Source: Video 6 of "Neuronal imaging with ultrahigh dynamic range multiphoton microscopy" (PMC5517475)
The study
The authors build an electronic add-on for two-photon microscopes, called active illumination (AI), that adjusts the laser power pixel by pixel by negative feedback, and test it on structural imaging in mouse brain slices and on functional imaging in the living mouse brain.

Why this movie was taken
It is a conventional recording (AI off, fixed laser power), with the power set low so that detector saturation should be unlikely; it serves as a comparison for recordings at higher power and with AI on. It shows mitral/tufted cells and dendrites in the olfactory bulb of an isoflurane-anaesthetised Thy1-GCaMP3 mouse, imaged through a craniotomy, with mitral cells at 300-350 µm depth. The mouse is given an odor (amyl acetate or 2-methyl butyraldehyde; which one, and when, is not stated for this movie). The single grey channel is GCaMP3 fluorescence, brighter when calcium rises. One panel; 5.2 frames per second, 3.2 µs pixel time, 150 frames (about 29 s if played at the acquisition rate). No printed clock or scale bar.

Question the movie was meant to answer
With conventional imaging at low laser power, what can be seen of resting signals and of any odor-related calcium changes in cell bodies and dendrites, and how do noise and saturation affect them?

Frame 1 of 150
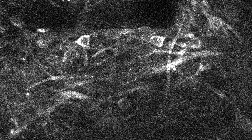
These are mitral and tufted cells, the output neurons of the olfactory bulb. Each normally receives odor-driven input from sensory axons through an apical dendrite in one glomerulus, and sends long lateral dendrites through the external plexiform layer. There, action potentials spreading along the dendrites open calcium channels, and the calcium triggers glutamate release onto granule cells, which return GABA. GCaMP3 in the cytoplasm brightens as calcium rises, so the recording asks whether odor raises calcium in somata and dendrites enough to stand out at low laser power.

In this frame, a few somata lie in a rough row, probably at or near the mitral cell layer. At least two have bright rims around dimmer centres, as expected when GCaMP3 stays out of the nucleus. Thin processes leave the left soma, while longer curved ones, probably lateral dendrites, cross the neuropil. The large dark areas lack labelled processes; the one bordering the soma row could be a blood vessel or its shadow.

The cells are probably near rest, since GCaMP3 is dim at low calcium. Some thick dendrites are nevertheless about as bright as the somata, while thin ones barely rise above photon noise. One frame cannot separate resting calcium from differences in expression or focus, so the brighter soma need not be more active.

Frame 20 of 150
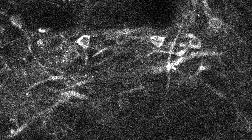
Most mitral and tufted cells stay near baseline over these roughly 3.7 s, but two of them carry slow calcium pulses of their own. The upper-left cell brightens by about half together with the thin dendrite running down from it, fades, and brightens again at the end, a little over 2 s later. The right soma of the row, with its thin leftward dendrite, also pulses twice, about 2 s apart. Soma and dendrite of one cell rising together along fixed courses, while the neighbours hold still, fits spontaneous bursts of spikes filling that cell with calcium. Movement in depth should have altered the neighbours as well, although it cannot be wholly excluded.

Mitral cells in anaesthetised mice often fire spontaneously, and GCaMP3 reports single spikes poorly, so the visible pulses are probably bursts and the flat cells need not be silent. The left soma keeps a bright rim around a dim centre, and the thick dendrites beneath the right-hand cells stay level, arguing against an odor response so far. The upper-right cell's apparent changes of shape stay within photon noise. The tissue only jitters slightly sideways, plausibly with breathing or heartbeat.

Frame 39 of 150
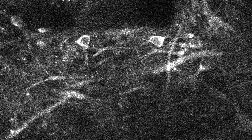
The mitral and tufted cells still show no population response to odor over these roughly 3.7 s, while two cells continue their spontaneous calcium pulses. The right soma of the row brightens and dims twice, with peaks under 2 s apart, keeping its place and outline; when calcium is high its rim and body fill in, and when low it thins to a faint ring. The upper-left cell and its dendrite fade and then brighten once strongly near the end, just when the right soma is dim. Because the two cells do not keep time with each other, a single movement of the tissue explains them poorly, and separate bursts of firing explain them better.

The left soma keeps its rim and dim centre, and the right soma's ring-shaped neighbour and the thick dendrite beneath hold about the same GCaMP3 signal throughout. A sustained odor-driven burst would probably raise calcium in soma and proximal dendrites together and outlast several frames. Odor may not have arrived, these cells may not be tuned to it, or weak firing may be hidden in photon noise.

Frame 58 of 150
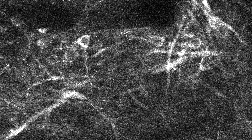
Most mitral and tufted cells stay near baseline for about 3 s, then in the last 0.6 s calcium begins to rise in some of them, possibly the start of an odor response. The upper-right cell leads: its soma and tapering processes brighten in place over four frames. The lower-left body and its thick dendrite follow a few frames later, a thin process running down and away from the body becomes visible, and the surrounding neuropil lifts. Such rises, with outlines unchanged, fit action potentials spreading through dendrites and opening calcium channels. The outer part of the lower-left dendrite had already been creeping up, so some of its activity is older.

Two cells go the other way. The right soma of the row pulses twice more, then dims in place to its lowest level yet, reduced to a faint ring just as the others rise. The upper-left cell, after one more pulse, fades together with its dendrite and stays dim. Both could be lulls between spontaneous bursts, or inhibition recruited by odor-driven neighbours. The left soma has not yet brightened. If spiking drives the rise, GCaMP3's slow decay should keep the same processes bright over the following frames.

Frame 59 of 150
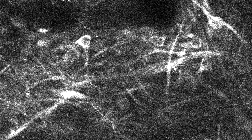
The mitral and tufted cells keep brightening over this 0.2 s, which strengthens the case for a calcium rise, possibly odor-driven. The swollen body at the top of the lower-left dendrite gains most while keeping its place and tapering outline. The left soma, flat until now, gains signal around its dim centre, and so does the compact body beside it. The upper-right cell and its processes continue upward. Such a staggered rise would suit cells that begin spiking at slightly different moments, each loading soma and proximal dendrites with calcium that GCaMP3 reports over hundreds of milliseconds.

The rise is not uniform. The curved process above the swelling gains a little overall, although it looks patchy in this noise, and its neighbour to the right gains more. A faint large ring below the left soma becomes clearer. The right soma of the row stays dim, so the brightening follows particular cells, not the whole field, and one frame cannot show persistence.

With several processes leaving it, the swelling is probably a cell body.

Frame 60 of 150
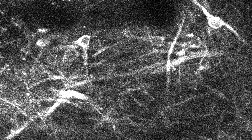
The lower-left cell holds its high GCaMP3 signal for another 0.2 s, and the brightening now clearly includes the first stretch of its thick dendrite, whose course is unchanged. Signal that lasts in the swollen body and strengthens in the attached dendrite fits spikes adding calcium faster than it is cleared, probably odor-driven, though the odor's timing is unknown. The body shows no dim nucleus: the plane may miss it, or the signal may be clipped, hiding any further rise there.

Elsewhere, more cells load with calcium. The upper-right soma now shines as a full round body with a bright rim and dimmer nucleus between its two processes, because more cytoplasmic signal makes its outline plain. The compact body beside the left soma gains again, as does the left soma's downward process, while that soma itself pauses. A thin process at the far left, crossing toward the lower-left dendrite, emerges from the brightening neuropil. The right soma of the row and its ring-shaped neighbour remain unresponsive, so recruitment is still partial.

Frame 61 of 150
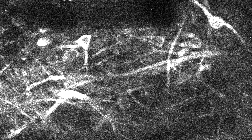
The calcium rise now appears in several mitral/tufted cells at once, the best evidence so far for a population response, probably to odor. The left soma, which had gained only a little signal, brightens sharply within 0.2 s together with its leftward and downward processes. Its triangular outline stays put and its nucleus remains a dim patch, so calcium entry during spiking explains this well. The compact bright body to its left also brightens in place, while the lower-left cell stays bright but probably clipped, so a further rise there could be missed.

The long process running toward the right-hand group gains signal along much of its length, consistent with spikes invading a lateral dendrite. The curved process above the lower-left cell brightens strongly, continuing a rise under way for several frames. The small angular cell below the right-hand group starts to gain signal. By contrast, the upper-right soma has nearly levelled off, its nucleus harder to see as the signal nears the ceiling, and the right soma of the row and its ring-shaped neighbour have not joined. Recruitment therefore differs from cell to cell, as separate glomerular inputs would predict.

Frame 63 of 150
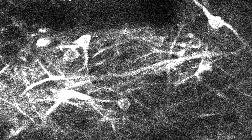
The mitral/tufted cells hold their high calcium for another 0.4 s, the persistence expected if continued spiking and GCaMP3's slow decay underlie the response. The left soma and its downward process stay bright in the same place, and its nuclear patch is now harder to pick out, most simply because much of the soma has reached the brightness ceiling. The lower-left cell also stays high and clipped, while the curved process above it remains bright and now shows a fork. The long process toward the right-hand group keeps gaining signal, so calcium is probably elevated in dendrites as well as somata.

Two more cells join. Below that process, a small angular cell brightens steeply over two successive frames and its lower dendrite emerges with it. Right of the lower-left cell, a small round body brightens as a thin neurite reaching toward it also gains signal; it had been faint but present in the same place before. Soma and neurite rising together fit recruitment by spiking better than a change of depth. The right soma of the row still does not respond.

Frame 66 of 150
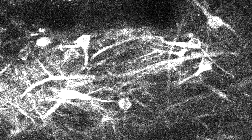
The calcium response is still spreading through the mitral/tufted population over this 0.6 s, and the right-hand group now joins it. The ring-shaped soma at the far end of the group, unresponsive until now, brightens frame by frame in its old outline. Its thick process and the long arch that appears to continue from it toward the left soma brighten with it. A steady rise along a fixed course fits spikes carrying calcium entry into a lateral dendrite. A thin process also becomes visible on the soma's other side. This cell lags the lower-left cell by about 1 s, so its input probably comes through a different glomerulus or a weaker drive.

The right soma of the row is harder to judge, because bright processes now cross it; its own outline remains faint. The left and lower-left cells stay bright, the small angular cell holds its signal, and the small round body fills in further in place. Meanwhile the upper-right cell, the first to respond, begins to fade in soma and processes together. A brief burst followed by calcium clearance would look like this, though a small change of depth could contribute.

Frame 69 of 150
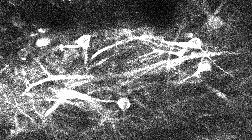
The mitral/tufted population reaches its peak calcium load, with somata bright in place and lateral dendrites loaded, as expected if firing continues. Over this 0.6 s the left and lower-left somata stay at the brightness ceiling, so only their being high can be read. The ring-shaped right-hand cell still climbs, and its arching process and a parallel dendrite below it strengthen along their whole visible lengths. Spikes cross such dendrites in milliseconds, so a gradual gain reflects calcium building up over many spikes and GCaMP3's slow kinetics, not a travelling wave. Mitral lateral dendrites are known to form reciprocal synapses with granule cell spines (PMC7704106), so this calcium would drive glutamate release and recruit lateral inhibition, which this movie cannot show.

The upper-right cell keeps losing signal in soma and both tapering processes while its neighbours brighten, and a fainter crossing process is left showing. Falling calcium after a response of only about 2 s explains this well; inhibition by the active neighbours is one possible cause, and depth change a less likely one. The small round body keeps its brightness and outline, with a thin process reaching it from the lower-left cell's side, so it is probably a cell with its own neurite.

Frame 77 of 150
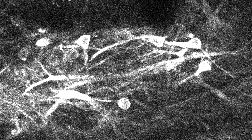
The mitral/tufted cells keep their somata loaded with calcium over these roughly 1.5 s, more than 3 s into the response, but the field as a whole is already past its peak. The field's rise has shrunk by about a fifth, mostly in neuropil and lateral dendrites, while the left, lower-left, ring-shaped and small angular cells stay bright in place. Thin dendrites have a large surface for their volume and probably clear calcium faster, and clipping hides any small fall in the somata.

One cell moves against this trend. The right soma of the row, present at rest but dim when the others rose, now fills in at its old position and brightens strongly, so it is probably a late responder. The arch that crosses near it brightened earlier, together with the ring-shaped cell, and probably belongs to the latter. The upper-right soma has returned to its resting level, completing a brief response.

Dendrites and neuropil also flicker together from frame to frame, brighter then dimmer. Mitral/tufted firing is known to follow respiration (PMC5179112), so breath-locked input is a plausible cause, but this frame rate is too slow to fix the rhythm. The dimmer dendrites in the last frame are one such low point on top of the decline.

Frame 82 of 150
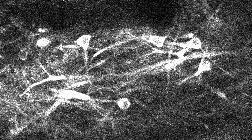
The mitral/tufted cells are losing calcium slowly, about a third of the field's rise having gone by the end of this second. Neuropil, lateral dendrites and the small round cell fall most clearly; the round cell now shows a dimmer patch inside a bright rim, as expected when cytoplasm dims around a nucleus that excludes GCaMP3. The small angular and ring-shaped cells dip slightly. The lower-left cell and its forked neighbour look unchanged, but both sit at the brightness ceiling, so a modest fall there would be invisible. The right soma of the row stays at the height it has just reached.

The falling dendritic signal with persistently bright somata suggests that firing is slackening while the larger cell bodies still hold calcium, or that clipping makes the somata look steadier than they are. The long lateral dendrites and the neurite reaching the small round cell dim and recover within 0.2 s together with the neuropil, so these flickers are the population's fast rhythm or slight sideways jitter, not separate events. The upper-right cell remains at rest, and the upper-left cell stays dim.

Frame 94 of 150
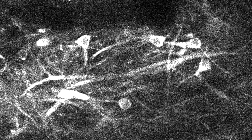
The calcium response continues to wane over these 2.3 s, unevenly between cells. About half of the field's peak rise is left. The small round cell loses signal while keeping its place and outline, going from a bright rim to an even, dim grey as noise swallows its nucleus, and the ring-shaped right-hand cell with its thick process also falls. The small angular cell dims more slowly, and its lower dendrite fades to a flickering trace. Such steady falls in place fit calcium being pumped out as firing slackens.

The left soma and the right soma of the row stay bright around dim nuclear patches, and the lower-left cell, its forked neighbour and the compact body stay bright too, though all of these are at least partly clipped. They may still be firing, or may have started from a higher calcium load. The long dendrites toward the right-hand group persist but weaken.

The upper-left cell, which pulsed before the response, has shown no pulse since just before it began, some 8 s ago. Its soma is only a faint ring. Odor can suppress some mitral cells while exciting others under anaesthesia (PMC10157098), so it may be inhibited, though a spontaneous lull would look the same.

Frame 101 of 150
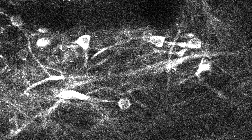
The upper-left cell now comes back: over these 1.3 s its soma brightens by about half, and the thin dendrite running down from it reappears along its former course. Soma and dendrite rising together after a silence of about 8 s fit renewed firing. Release from odor-driven inhibition, a rebound after it, or simply the next spontaneous burst could each produce this. The dendrite runs down to the forked process and appears to touch it, but the fork stayed bright while the upper-left cell was dark, so the two probably belong to different cells that cross.

The responding cells hold about half of the field's peak calcium load and decline slowly. The left, lower-left and right row somata stay bright in place, the small angular cell keeps its level, and the small round cell wavers around a slow fall with a speckled rim, within photon noise. As the neuropil dims, the lower-left cell's dendrite stands out farther from the soma although its outer part has not brightened, so this is better contrast, not a spreading calcium signal.

The dendrites and neuropil still flicker together between frames, and slight sideways jitter accompanies it, both plausibly paced by breathing.

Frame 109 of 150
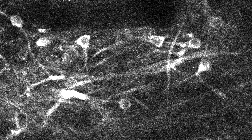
The responding mitral/tufted cells decline together over these 1.5 s, leaving about a third of the field's peak rise. The right soma of the row and its ring-shaped neighbour lose signal in place, the thick link between them weakens, and the arching dendrite thins. Nuclear patches stand out more clearly in the right row soma and the small angular cell, and the small round cell drops to a thin ring. Dimming cytoplasm around a visible nucleus, alongside weaker dendrites, fits calcium being pumped out or buffered as firing slackens. The left soma falls only a little, and the lower-left cell stays bright and clipped, so cells probably differ in firing or calcium load.

The upper-left cell does the opposite. Its soma climbs further, well above the pulses it made before the response, and its thin dendrite can be followed in most frames down to where it crosses the forked process. A cell that was dark during its neighbours' response and is now at its brightest probably fires out of step with them, as expected if inhibition had held it down and then eased. That remains a guess, since no inhibitory signal is recorded. The steep process looks sharper mainly because the neuropil around it has dimmed.

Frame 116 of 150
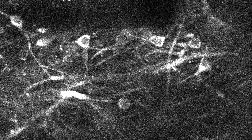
The responding mitral/tufted cells continue their slow, uneven loss of calcium over these 1.4 s, with about a quarter of the field's peak rise left. The compact body beside the left soma dims in place, and the left soma's nucleus stands out more clearly inside its rim, as expected if the cytoplasm is being cleared of calcium. The lower-left soma and forked process are still bright and partly clipped, so their own decline is under-read. The thick dendrite beneath the right-hand cells is back at its resting brightness.

The right soma of the row dims for several frames and then brightens again around a clear nucleus, without any matching change in its neighbours. This resembles the spontaneous pulses it made before the response, so its background bursting has probably resumed. The upper-left cell stays near its highest level, with its dendrite continuous down to the forked process. There it seems to become two strands: one probably is this dendrite passing on beyond the fork, the other the fork's own upward branch.

The small angular cell shows an upward process reaching the thick dendrite above, which may be a true connection or an overlap.

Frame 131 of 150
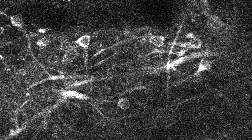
The mitral/tufted cells have now lost about nine-tenths of the field's peak calcium rise, and the lower-left cell clearly joins the decline. Its soma stays solidly bright for about the first 1.4 s, then turns progressively grainier in place over the next 1.5 s. It has probably dropped below the brightness ceiling, so clipping may have hidden an earlier fall. The forked process dims over the same period, and the compact body beside the left soma shrinks to a speckled patch. The left soma and the ring-shaped cell are already back at about their resting brightness, while the small angular cell remains well above its own. Firing is probably winding down at different rates, with pumps and exchangers clearing calcium.

Background bursting continues in the two cells that showed it at rest. The right soma of the row makes another weak pulse while its overall level sinks. The upper-left cell and its dendrite fade together and then return, while the forked process they cross only falls, which supports their being separate cells.

The bright right-hand thick dendrite sits at its resting level, so it is not evidence of continued firing. The beaded process below the forked one stands out as the surrounding neuropil darkens.

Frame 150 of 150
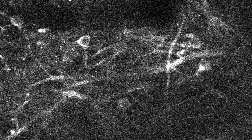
The mitral/tufted cells finish clearing their calcium load as the recording ends, and the field as a whole is back within a few percent of its starting brightness. The lower-left soma is still nearly solid for the first 0.6 s, then grows dimmer and grainier in place over the next 3 s until it is close to rest; part of this lateness comes from clipping, which hid its earlier fall. The forked process weakens too, and the compact body beside the left soma shrinks to a faint speck. The small angular and small round cells remain above their starting levels, so calcium or firing lingers there.

Some cells end below where they began. The left soma keeps a rim around a distinct nucleus but is a little dimmer than at rest, and the right soma of the row is much dimmer, its pulses nearly gone. Reduced spontaneous firing after the response could explain this; bleaching or a slow drift in depth may contribute. The upper-left cell fades with its dendrite and begins another pulse in the final second, so background bursting persists there. The right-hand thick dendrite simply stays at its resting brightness.

At this low power, calcium changes in somata and thick dendrites stand out, but the peaks clip and thin dendrites sink into photon noise as they dim.

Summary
Mitral and tufted cells carry odor information out of the olfactory bulb. Their spikes invade the soma and lateral dendrites, where calcium entry brightens GCaMP3 and, as known from other work, triggers glutamate release onto granule cells. For about the first 10 s most cells stayed flat, but the upper-left cell and the right soma of the row made slow calcium pulses every 2-3 s, each in its own soma and dendrite. From about 10.4 s (frame 55) calcium rose cell by cell: the upper-right cell first, then the lower-left cell, the left soma at about 11.5 s, and the ring-shaped right-hand cell by about 12.5 s. The right row soma dimmed as the others rose and joined only at about 14 s; the upper-left cell stayed dim from about 10 to 18 s and then rose above its earlier pulses. The field peaked at about 13 s (frame 69), fell to half of its rise by about 19 s (frame 101) and was nearly back by 28.7 s (frame 150). Cells differed: the upper-right response lasted about 2 s, whereas the lower-left cell dimmed mainly after about 24 s. The tissue jittered only slightly sideways, so most brightness changes are better read as calcium than as refocusing.

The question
The movie answers much of it. At rest (frame 1), some soma rims and thick dendrites are visible, but thin dendrites barely exceed photon noise. A large calcium rise is clear in somata and dendrites (frames 59, 69 and 101), as is its decline. Two other recordings of the same cells, at higher power and with AI on, show the same cells rising in nearly the same order at the same point in the recording. That makes an odor response very likely, although no stimulus mark or odor-free control is shown. Low power does not prevent saturation: the authors state that it occurs here, and at the peak most of the lower-left, left and compact-body somata and the forked process sit at the brightness ceiling. Their peak size is therefore unreliable and their decline looks later than it was. Individual clipped spots could still reflect the display instead of the detector. Noise hides weak activity and makes a return to rest hard to judge in fine processes.

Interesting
First, cells respond at different times and for different durations. The upper-right cell starts about 0.4 s before the lower-left cell, which leads the left soma by 0.2-0.4 s, and the ring-shaped cell lags by about 1 s; the upper-right cell is back at rest while the others are still bright. This sequence recurs in all three recordings, so I am fairly sure of it. Different glomerular input, tufted versus mitral identity, or lateral inhibition could explain it. Volumetric imaging with a respiration trace, then local block of GABA-A receptors, would separate these.

Second, the upper-left cell pulses at rest, goes dark during its neighbours' response and returns afterwards, also in all three recordings. Suppressed as well as excited odor responses are known in mitral cells under anaesthesia, but are hard to see with GCaMP3 (PMC10157098); a cell with strong resting activity would be where to look. I think inhibition is likely, but depth drift or a lull is not excluded, and its dimming begins slightly before the others rise. A calcium-insensitive second label and an odor-free trial would test it.

Third, the compact body beside the left soma is faint at rest, solidly bright during the response, and faint again at the end. Low resting calcium with strong drive could explain this, so choosing cells from resting images might miss responders. I am confident it responds, but not that it is a whole soma.

